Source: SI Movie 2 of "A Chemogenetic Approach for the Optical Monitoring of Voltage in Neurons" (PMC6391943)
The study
The authors attach a synthetic Nile Red-based dye to a small protein tag displayed on the cell surface, and test whether its fluorescence can be used to read membrane voltage in chosen cells.

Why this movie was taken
It tests the tethered dye in a cultured, dissociated dorsal root ganglion sensory neuron (probably mouse). The neuron carries ACP-GPI, a membrane-anchored tag delivered by AAV, labelled with CoA-PEG11-NR (STeVI1; 2 µM in the linked figure). It is patch-clamped and given a current injection of 80 pA for 80 ms. Top: computed pseudocolour map of fractional fluorescence change (∆F/F, %). Bottom: greyscale image of the baseline fluorescence of the same neuron. Single trial, no averaging, epifluorescence. The linked figure was recorded at 500 frames per second (2 ms per frame); whether the 11 movie frames keep that spacing is not stated. No clock, colour scale or scale bar is visible.

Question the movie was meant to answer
Does the dye signal change around the current injection, and if so, where in the image and when?

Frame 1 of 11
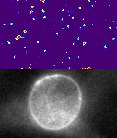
The dorsal root ganglion neuron appears to be at its baseline, with no coherent optical response: the ∆F/F map is nearly uniform, and its isolated specks do not trace the cell outline. They cover only about 2-4% of both the labelled soma and the cell-free background, as single-trial pixel noise would.

The cell is a sensory neuron whose cultured soma has rounded up. ACP-GPI is held by its lipid anchor in the outer leaflet of the plasma membrane, and the flexible PEG linker lets the attached Nile Red reach into the bilayer. The baseline image fits this, with a sharp labelled rim where the membrane is seen edge-on. The signal across the soma probably comes largely from membrane above and below focus, though internalised dye could contribute; the dimmer patch may overlie the nucleus, but this is uncertain.

In sensory neurons generally, potassium conductances help hold the resting potential negative. Injected current charges the membrane, and if threshold is reached, voltage-gated sodium channels open and produce a spike, before sodium-channel inactivation and potassium efflux repolarise it. The experiment asks whether the tethered dye reports such a change; in the authors' other recordings this dye dims when the membrane depolarises. A genuine voltage signal should follow the labelled membrane, appear nearly together around the soma, and then reverse.

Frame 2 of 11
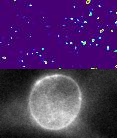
The neuron still shows no resolvable voltage response. The ∆F/F specks have reshuffled rather than grown: those in the previous frame are mostly gone, and new ones lie both over the soma and beyond its edge without tracing the labelled membrane. A real potential change should shift the tethered Nile Red around much of the soma together, because a compact, rounded cell body is nearly isopotential, so this scatter fits uncorrelated pixel noise better than local membrane activity.

This does not prove that the membrane is at rest. If current injection has begun, the membrane capacitance would charge gradually, and a small subthreshold depolarisation could be hidden in a single unaveraged trial. The frames do not mark stimulus onset, so resting and early charging cannot be separated. The unchanged greyscale view is the baseline reference, so it says nothing about voltage at this moment.

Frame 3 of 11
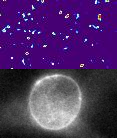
The neuron still gives no coherent optical response, so there is no sign yet of a depolarisation large enough for the tethered Nile Red to report in this single trial. The ∆F/F specks have rearranged again. A looser group now straddles the soma's left edge, but it spreads into cell-free background as readily as over the cell and does not follow the labelled rim. One of the strongest excursions lies well outside the soma, where there is little labelled membrane to sense voltage, which again points to noise.

The lack of carry-over also argues against gradual membrane charging as the source of the specks: a sustained depolarisation should keep the same membrane shifted from one frame to the next, provided the frames are closely spaced. The neuron is probably at rest or still below threshold, and the map cannot distinguish these.

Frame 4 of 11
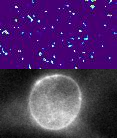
The neuron still shows no cell-wide voltage response, so it is probably at rest or only weakly depolarised. The ∆F/F specks have redistributed without an overall rise across the soma, and one of the strongest excursions again lies in cell-free background beyond the upper right of the cell.

One detail deserves checking: a few specks now form a short arc close to the labelled lower-left rim, where ACP-GPI-tethered Nile Red would sense voltage. The rest of the rim does not respond with it, and a looser group crosses the right edge without following it. Because current should spread through a compact soma very quickly, a depolarisation confined to one stretch of membrane is unlikely, although uneven dye signal could make a small, cell-wide change show up only in patches. Chance alignment of noise is the simpler reading. If the arc is an early response, it should persist and extend around the soma in the next frames.

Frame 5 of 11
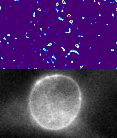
The neuron may be starting to depolarise, but a response is not established. The larger ∆F/F excursions now gather over and around the soma, covering about a tenth of it against about 2% of the cell-free background. Noise alone has so far fallen about equally on cell and background, so this clustering is the first weak hint of a signal from labelled membrane.

The earlier lower-left arc fails its test: a loose cluster remains nearby, but it has broken up and has not spread along the rim. Excursions are densest toward the lower-right rim, where a new curved streak touches the membrane and then bends away beyond it, so it does not trace it. Most of the soma between patches stays near baseline.

If injected current is charging the membrane, tethered Nile Red could be crossing the detection limit only in scattered pixels, though chance clustering is still possible. A real depolarisation should next strengthen together around the labelled membrane.

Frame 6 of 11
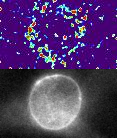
The neuron now gives its first convincing optical response, probably a large depolarisation driven by the injected current; the authors' legend says that the neuron fires an action potential in this recording. Between two frames, strong ∆F/F excursions have joined into a broken ring along the labelled rim, on both flanks, across the upper right and around the bottom. They cover about 60% of the rim, against about 5% of the cell-free background. Nearly simultaneous change around the cell fits an isopotential soma whose tethered Nile Red senses a shared shift in membrane field. Gaps in the ring probably reflect single-trial noise rather than unresponsive membrane.

The response thins inward, to about 12% of the central soma. Edge-on membrane packs more voltage-sensing dye into each pixel, whereas out-of-focus or internalised dye probably dilutes the fractional change over the centre. A similar gradient accompanies spikes in the authors' other sensory neuron, where the dye dims by about 3% at the rim and less than 2% over the middle.

The abrupt onset suits a spike, but fast charging is possible, and stimulus timing is not marked. Change on both flanks argues against sideways movement, and the weak centre argues against a lamp flicker, which would change all labelled areas by a similar fraction; a focus shift is harder to exclude. A spike should reverse quickly.

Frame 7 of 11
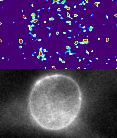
The neuron's optical response is already subsiding, as expected if the membrane has begun to repolarise after a spike. The broken ∆F/F ring now covers about a third of the labelled rim, little more than half its previous extent, having lost most of its bottom and right-hand parts, and its strong excursions are fewer. The fall spans well-separated stretches of rim, consistent with a shared voltage change in an isopotential soma.

Patches remain along the upper-left flank, at the lower left and toward the lower right, all close to labelled membrane. Together they are far denser than the specks over cell-free background, so the neuron is probably still partly depolarised, as in the slow falling phase of many sensory-neuron spikes. Dye lag could add to this: a review lists about 2 ms for the tethered Nile Red response (PMC6739974). Separate patches should not be read as membrane repolarising late, since noise decides which stretches stand out; the upper-left rim fills part of a gap left in the previous frame.

The quick reversal weakens plain capacitive charging, which should persist while current flows. If frames are 2 ms apart, the 80 ms injection could still be on, so sodium-channel inactivation and potassium efflux would probably be driving the decline. A brief focus shift remains possible.

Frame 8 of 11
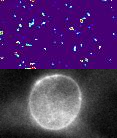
The neuron's optical response has fallen back into the noise, as expected if the membrane has largely repolarised. The ∆F/F ring is gone: the lower-left patch has vanished, only a small, weaker cluster remains near the upper-left rim, and the other specks are isolated and scattered through cell-free background as well. Specks now cover about 7% of the rim and 4% of the background, within the range seen before the transient.

The tethered Nile Red signal therefore rose sharply in one frame and faded over about two. A brief rise and fall suit a spike, with sodium-channel inactivation and potassium efflux ending it. At 2 ms spacing, a response of a few milliseconds would be reasonable for a sensory neuron whose spike is further smoothed by a dye response of about 2 ms (PMC6739974).

This return does not prove that the neuron is back at rest. If the 80 ms injection is still on, a modest depolarisation could persist undetected. An after-hyperpolarisation would probably not show at all, because the map appears to show changes in only one direction. Full reversal argues against lasting focus drift, though not a transient shift.

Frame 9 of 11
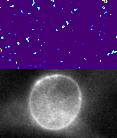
The neuron stays in the quiet state it reached after the transient, with no second spike visible and no coherent signal from its labelled membrane. The last ∆F/F cluster near the upper-left rim has gone. The few specks left near the rim, on the left flank, at the lower left and toward the top, are isolated and do not join into an arc. A short row of specks lies inside the soma over its dimmer patch, away from edge-on membrane and with no matching change around the rim, so it is poor evidence for local activity.

The absence of any rebound strengthens the reading of one brief, spike-like event. If frames are 2 ms apart and current is still flowing, sodium channels still recovering from inactivation and open potassium channels could be holding the neuron refractory. A modest plateau depolarisation could still be hidden in this single trial, and an after-hyperpolarisation would probably fall outside what the map displays.

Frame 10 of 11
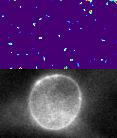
The neuron remains in the quiet state that followed its transient, with no second spike and no coherent change along the labelled membrane. The ∆F/F specks have reshuffled again. Single small specks touch the rim at the lower left, upper left and upper right, but the stretches between them stay at baseline, and some of the strongest excursions lie in cell-free background beyond the upper right. The row over the dimmer patch has not persisted, which supports reading it as noise.

Four frames after the ring appeared, the response still looks like a single event. At 2 ms spacing that is only about 8 ms, and all 11 frames would span about 20 ms, much less than the 80 ms injection. The movie therefore could not show whether the neuron fires again later in the pulse or stays silent. Refractoriness remains a plausible cause of the quiet, while a small maintained depolarisation would probably go undetected.

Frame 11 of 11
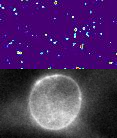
The neuron ends the movie without a second resolvable response. A loose ∆F/F cluster has appeared around its right edge, but it spreads both into the soma and into cell-free background, and the rest of the labelled rim stays quiet. A short diagonal group crosses the soma centre, away from edge-on membrane. Neither fits a shared voltage change in a nearly isopotential cell body, although with no later frame, persistence cannot be tested. Specks are no denser over the soma than off it here, unlike frame 5, whose excursions did favour the cell; early depolarisation there remains possible but unproven.

Over the whole movie, only the transient in frame 6 clearly followed the labelled rim, and it had largely faded by frame 8. It was probably one spike, sensed by tethered Nile Red as sodium entry depolarised the membrane and potassium efflux restored it. The authors' legend says that the neuron fires an action potential, but without the electrode trace the frames cannot confirm it or place it relative to the injected current; a brief focus shift is not fully excluded.

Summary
The neuron carries ACP-GPI in the outer leaflet of its plasma membrane, and a flexible linker lets the attached Nile Red sit in the bilayer and sense its electric field. Through frames 1-4 the membrane gave no resolvable response; small ∆F/F specks reshuffled over cell and background about equally, as noise would. In frame 5 they favoured the soma (about 10%, against 2% of background), a possible but unproven early depolarisation. In frame 6 strong excursions appeared together around about 60% of the labelled rim, as expected when a nearly isopotential soma depolarises. The ring fell to about 33% in frame 7 and 7%, within noise, in frame 8, and did not recur in frames 9-11.

The probable event is one action potential, as the authors' legend states: injected current reached threshold, sodium channels opened, then inactivation and potassium efflux repolarised the membrane. If frames are 2 ms apart, the clear onset was about 10 ms into the clip, fading took about 4 ms, and the movie spans about 20 ms. The static greyscale image gives anatomy only.

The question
Largely answered for where and in which frames, not for stimulus timing. The dye signal does change, and the change follows the labelled plasma membrane at the soma rim, is weak over the central soma (about 12%) and near noise in cell-free background (about 5%). It is clear in frame 6, subsiding in frame 7 and essentially lost in noise by frame 8; frames 1 and 4 show the quiet state before it, frames 9 and 11 the quiet state after. A brief transient in a single trial supports detection of one spike. The movie cannot place it relative to current onset or offset, because neither the stimulus nor the electrode trace is shown and frame spacing is unstated. Without a colour scale, its amplitude and sign cannot be read, although the same dye dims on depolarisation in the authors' other recordings. The map appears to show only one direction of change, so an after-hyperpolarisation would probably be missed. A transient focus shift is not fully excluded.

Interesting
1. The rim responded much more than the central soma (frame 6). Edge-on membrane may hold more responsive dye per pixel, while internalised or out-of-focus dye dilutes the centre. The authors' spontaneously firing sensory neuron shows a similar gradient, with dips of about 3.0% at the rim and 1.3-1.8% inside, so the pattern is well supported, but its cause is only moderately likely. Confocal sectioning and selective quenching of surface dye would separate these causes.

2. The brightest stretch of rim, at the upper left, lies partly in a gap in the frame 6 ring, yet much of that gap responds in frame 7. Single-trial noise is therefore more likely than membrane that does not share the neuron's voltage. Confidence is moderate. Averaging repeated trials would test it.

3. The clear signal rose within one frame but faded over about two. This could reflect a broad spike: rat sensory neurons with an inflected falling phase, generally thought to be nociceptors, have half-amplitude durations near 2 ms, against 0.8 ms in those without (PMC6600424). A dye response of about 2 ms (PMC6739974) and chance frame timing could produce the same asymmetry, so confidence in any subtype is low. Simultaneous electrode recording, faster imaging, sodium-channel block with tetrodotoxin (many nociceptors have resistant channels) and subtype markers would test it.

